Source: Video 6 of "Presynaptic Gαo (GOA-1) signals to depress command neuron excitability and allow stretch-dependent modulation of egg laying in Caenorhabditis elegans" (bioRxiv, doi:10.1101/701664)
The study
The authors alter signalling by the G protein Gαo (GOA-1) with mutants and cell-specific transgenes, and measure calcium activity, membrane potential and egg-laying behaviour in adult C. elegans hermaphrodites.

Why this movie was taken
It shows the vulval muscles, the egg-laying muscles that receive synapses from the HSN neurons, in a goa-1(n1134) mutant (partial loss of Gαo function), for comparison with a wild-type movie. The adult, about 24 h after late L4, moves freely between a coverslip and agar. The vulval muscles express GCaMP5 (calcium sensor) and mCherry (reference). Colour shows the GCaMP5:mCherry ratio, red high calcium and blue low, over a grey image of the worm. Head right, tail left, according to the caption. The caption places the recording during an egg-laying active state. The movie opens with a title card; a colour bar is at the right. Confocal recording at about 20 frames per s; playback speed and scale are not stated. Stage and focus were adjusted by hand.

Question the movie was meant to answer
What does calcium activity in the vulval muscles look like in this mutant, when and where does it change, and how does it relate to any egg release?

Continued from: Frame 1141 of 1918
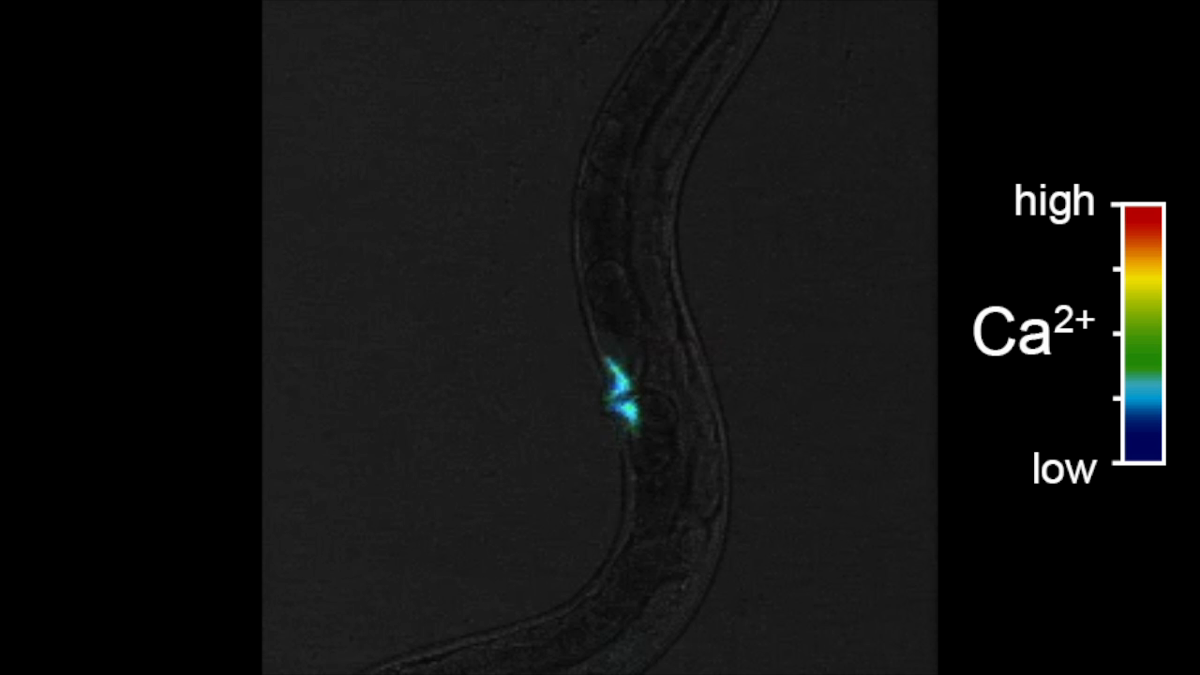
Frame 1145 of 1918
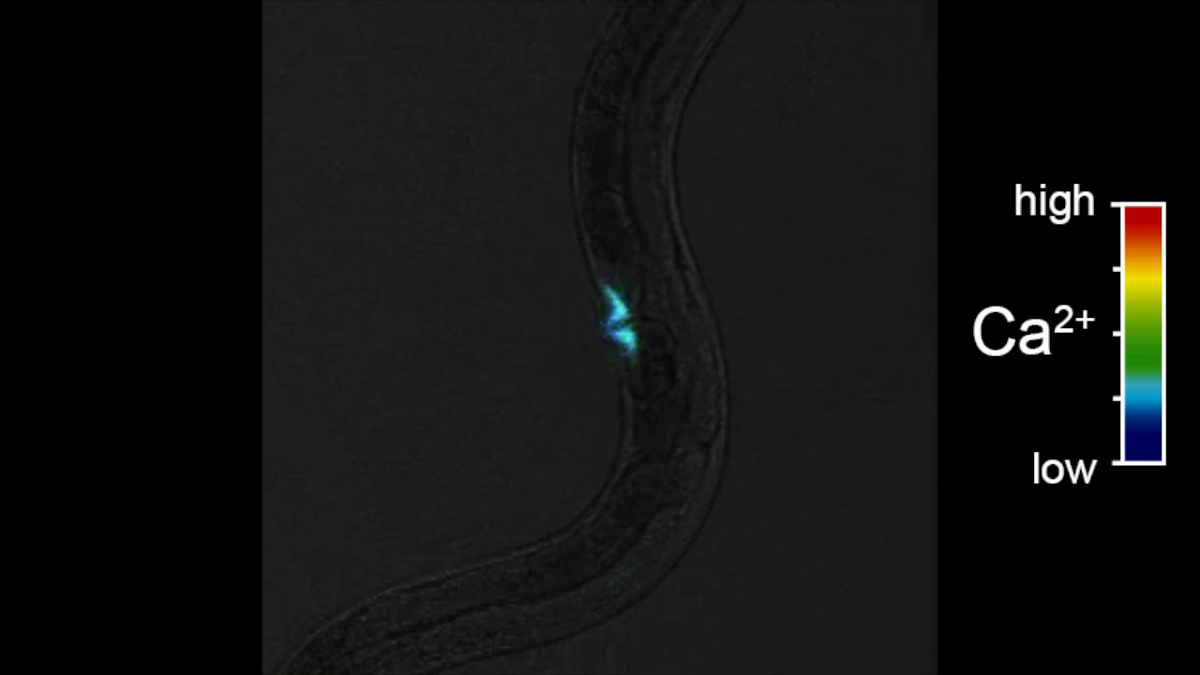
The vulval muscles remain at rest: both groups keep a similarly low GCaMP5:mCherry ratio, with no high-calcium spot near the slit or at either outer end, and no egg leaves. The vulva also keeps the same place on the body bend, because the worm is almost stationary and only the stage has moved. This interval therefore cannot test whether bending toward the vulval side recruits the muscles.

The oval outline beside the vulva, probably a stored egg, stays next to the relaxed muscles. If it is an egg, having one nearby is not enough to trigger firing at this moment, even with Gαo weakened. The muscles probably still need a well-timed excitatory input, but only a few frames have passed, too few to judge how long the pause lasts.

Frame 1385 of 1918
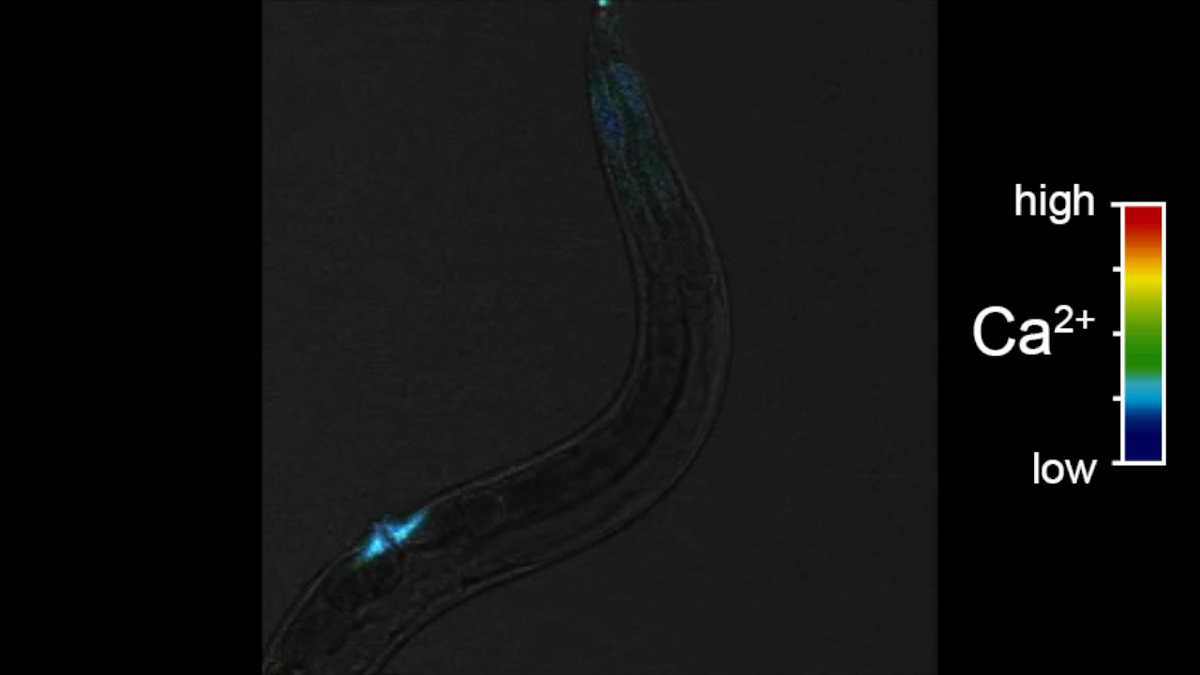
The vulval muscles stay quiet through a bend that could have recruited them. After hardly moving for much of the first half of the interval, the worm crawls slowly forward and the vulva passes along the inside of the curve. The GCaMP5:mCherry ratio rises only marginally, in the posterior group around frames 1281–1305, and never develops into a transient. Both groups then hold a low, symmetric ratio as the vulva moves toward the outside of the next bend and the muscles lengthen.

This result does not bear out the climb I predicted for this bend: locomotor input alone is not enough, so the muscles are probably in a less excitable phase. The slow, interrupted crawling also means fewer bends to supply that input. HSN drive may have dipped, or uv1 cells, which are activated by egg passage and release tyramine that inhibits HSN (PMC5142809), may still be acting; neither is visible here. Weak Gαo therefore does not produce firing in every cycle.

Ovals beside the vulva are probably stored eggs, so egg supply does not explain the pause. The trailing, narrow end is the tail, consistent with forward crawling, and its faint signal is probably gut.

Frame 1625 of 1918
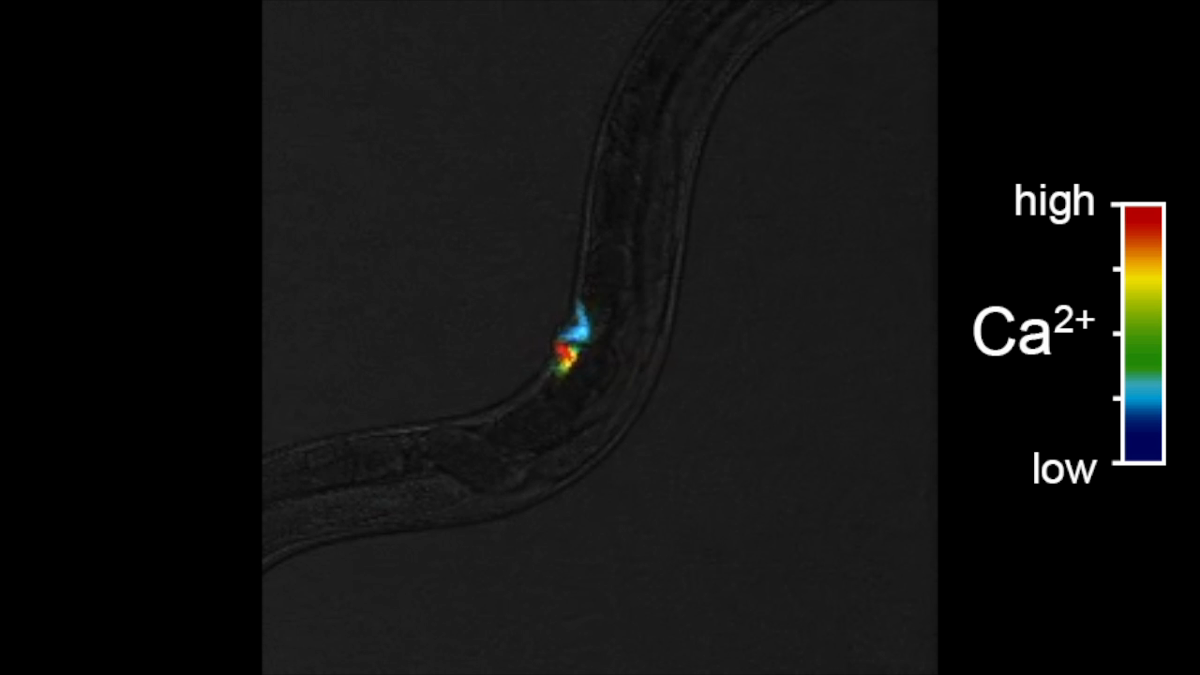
The vulval muscles break their pause with a strong twitch confined to one group, and no egg leaves. Both groups stay low and symmetric while the vulva lies on the outside of a bend, where the worm lingers almost motionless. Once it crawls on and the vulva moves toward the inside, the group farther from the tail, the anterior one, starts to fire at about frame 1565, reaches the top of the scale within some 12 frames, highest beside the slit, and shortens into a compact patch. It is still high at frame 1625 while its partner has not moved from low.

A local ratio near that of the egg-laying peak is therefore not enough: I earlier blamed weak drive or egg position, but failure to recruit both groups is probably another cause, since an oval, probably an egg, lies beside the vulva. The locomotor phase again fits. In wild type, twitches are strongest at the ventral tips of the vm1 muscles, which are driven by locomotor motor neurons rather than HSN or VC, and animals lacking HSN contract the two groups asynchronously (PMC5142809). The signal beside the slit would fit a vm1 tip, though vm1 and vm2 are not resolved. Probably a locomotor input fired one side while the HSN and VC input that normally binds both sides was too weak at that moment.

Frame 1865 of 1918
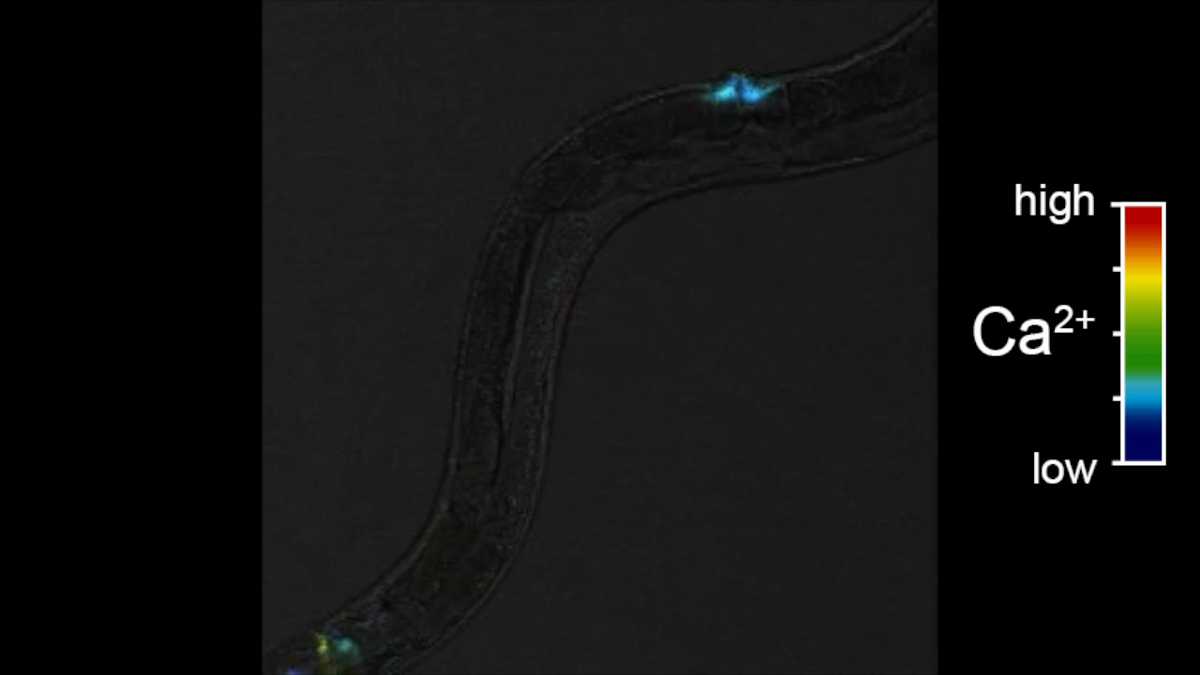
The vulval muscles end their one-sided twitch without recruiting the partner group or laying an egg. The anterior group's GCaMP5:mCherry ratio falls steadily from the top of the scale to low by about frame 1690, as the vulva passes from the inside of the bend onto a straighter stretch and the muscle lengthens, probably as calcium is cleared once excitation stops. The other group stays low throughout.

The vulva then passes the outside of the next bend with both groups low. As it approaches the following inside bend the anterior group lifts only slightly, little more than flicker, before the worm backs up from about frame 1815 and draws the vulva tailward over the outside of the bend again. Both groups end low and symmetric. A locomotor cycle that is cut short gives little response, so either the input was incomplete or the muscles' excitability, and the HSN drive that probably sets it, varies between cycles even with weak Gαo. Probable eggs still flank the vulva.

The labelled spots, probably head cells, come back into view at the far end from the tail, which identifies the group that twitched as anterior.

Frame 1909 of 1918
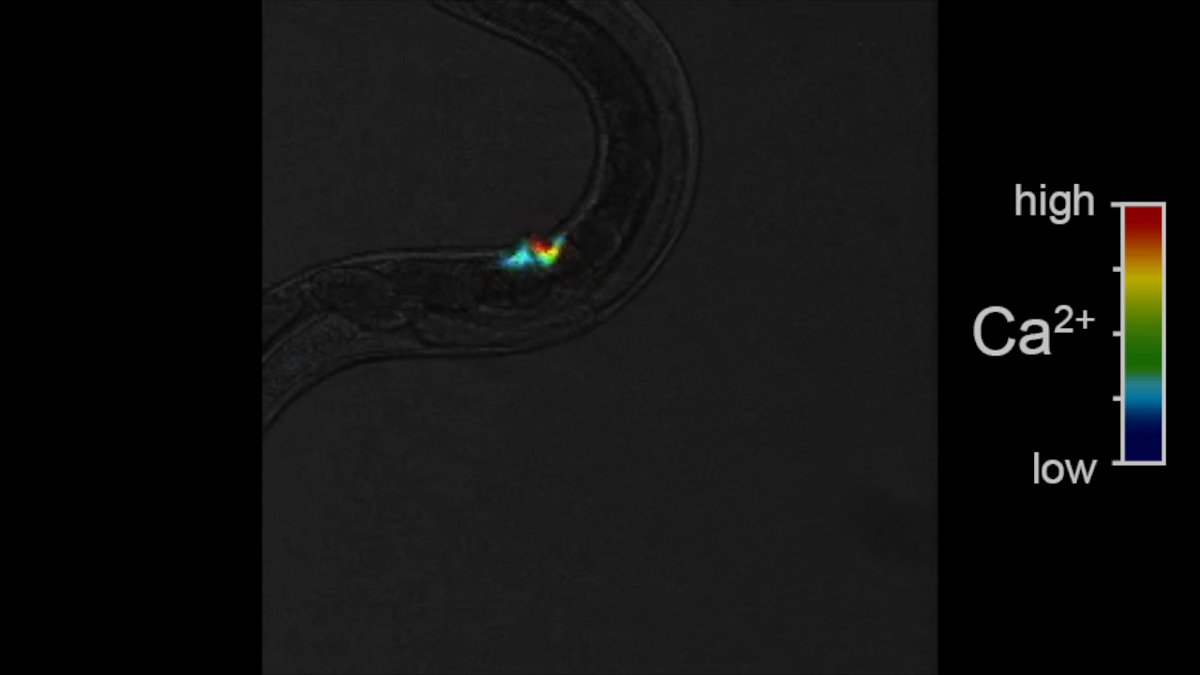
The vulval muscles fire another strong twitch, again confined to one group, and no egg is visible. Both groups lift slightly together, then from about frame 1877 only one jumps to the upper end of the scale within some 10 frames, highest beside the slit, and stays there while its partner holds at a low ratio. This is the posterior group, on the tail side of the slit, so the side that fires is not fixed. Probable eggs beside the vulva again suggest that recruitment of both groups, rather than egg supply, was lacking.

The rise begins on a straight stretch and persists as the tailward bend brings the vulva toward its inner side. The body slips tailward relative to a background mark, so the worm is probably backing up, and muscle activity does not require forward crawling. Weak Gαo probably keeps the circuit readily excited, perhaps through HSN, but coordination still varies. The twitch shows no sign of ending yet.

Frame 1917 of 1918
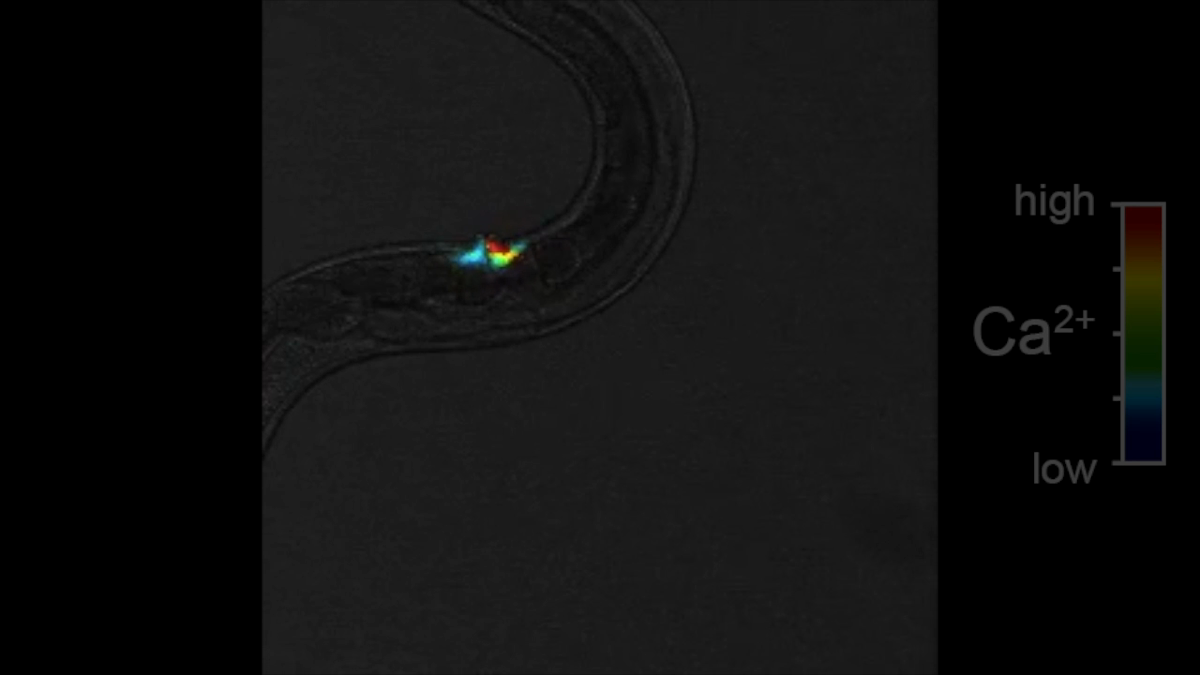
The vulval muscles hold their one-sided twitch to the end. The active posterior group keeps the top GCaMP5:mCherry ratio beside the slit, while its partner stays low and no egg emerges. The scale fades but the muscles remain readable; the twitch's decay is simply not recorded.

Calcium stays high as the vulva moves off the inner edge of the bend onto a straighter stretch, so the response can briefly outlast that posture; slow clearance or sensor decay may contribute. This slide along the track is headward, so the reversal has probably ended.

A rounded outline beside the active muscles is probably a stored egg. Across the movie, the one visible egg release came with the strongest rise in both groups, and strong one-sided twitches released none. Weakened Gαo probably favours recurrent firing, partly through HSN, but egg release still seems to need coordination; one animal cannot establish either.

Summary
The vulval muscles, in anterior and posterior groups, pull the vulva open so an egg can leave the uterus. From other work, HSN transmitters make them more excitable and Gαo restrains this circuit, partly in HSN. Frames 5–117 hold only the title, and the muscles enter view after frame 121. Between resting periods at a low ratio they fire brief events: a weak posterior twitch (137–149), transients in both groups (about 321–365, 469–510 and 685–741) and a posterior-only twitch (621–641), none with a visible egg. Both groups then fire again (853–877), relax partly, and from about 893 climb together to the top of the scale; an egg is outside by 929 and calcium falls symmetrically to low by about 1005. The muscles stay quiet for about 550 frames, though probable eggs lie beside the vulva. The anterior group then fires alone (1565–1680), and the posterior group fires alone from 1877 and is still high at 1917. Playback speed is unstated, so I give frame numbers rather than seconds.

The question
Partly answered. In this mutant, vulval muscle calcium is intermittent: transients start from a low ratio, some in both groups with either side leading, some confined to one. They often begin as the vulva leaves the outside of a bend or comes to the inside, during forward crawling and during backing, but not in every cycle. The one visible egg release, by frame 929, came with the strongest rise, when both groups were at the top of the scale; strong one-sided twitches released none. This supports coordination mattering, but one release cannot establish it, and the vulva was briefly out of view. The paper's wild-type movie, also of an active state, shows at least three releases with both groups at the top, and also strong one-sided twitches without a release. So neither pattern is peculiar to the mutant, and these two clips do not show more activity in it. A difference in how often or how long the circuit is active would need long recordings, and where reduced Gαo acts cannot be read from muscle calcium.

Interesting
First, one group can reach the top ratio while its partner stays low, and either side can do it (frames 1565–1680, 1877–1917). Spread between groups may therefore be gated separately from excitability. In wild type, twitches are strongest at vm1 tips, which locomotor neurons innervate, and animals without HSN contract the groups asynchronously (PMC5142809), so HSN input at vm2 may bind the two sides. The asymmetry is clear; the mechanism is a guess. Test by stimulating HSN or VC optogenetically while scoring both groups, with and without muscle gap junctions.

Second, rises tend to accompany a particular bend phase whether the worm crawls forward or backs up, but skip some cycles, suggesting locomotor input acts only when the muscles are excitable. Moderately sure of the timing, though posture could distort the ratio. Test by aligning many transients to bend phase, with a calcium-insensitive fluorophore pair as control, and in immobilised worms.

Third, the muscles stayed quiet after egg release with probable eggs nearby (frames 1005–1561). This could reflect uv1 feedback or fluctuating HSN drive, but the worm also crawled slowly or stopped for much of this time, so fewer bends may have reached the muscles. Low confidence, from one event. Test by measuring such pauses in tyramine-deficient mutants and imaging HSN and uv1, while tracking locomotion and counting stored eggs.

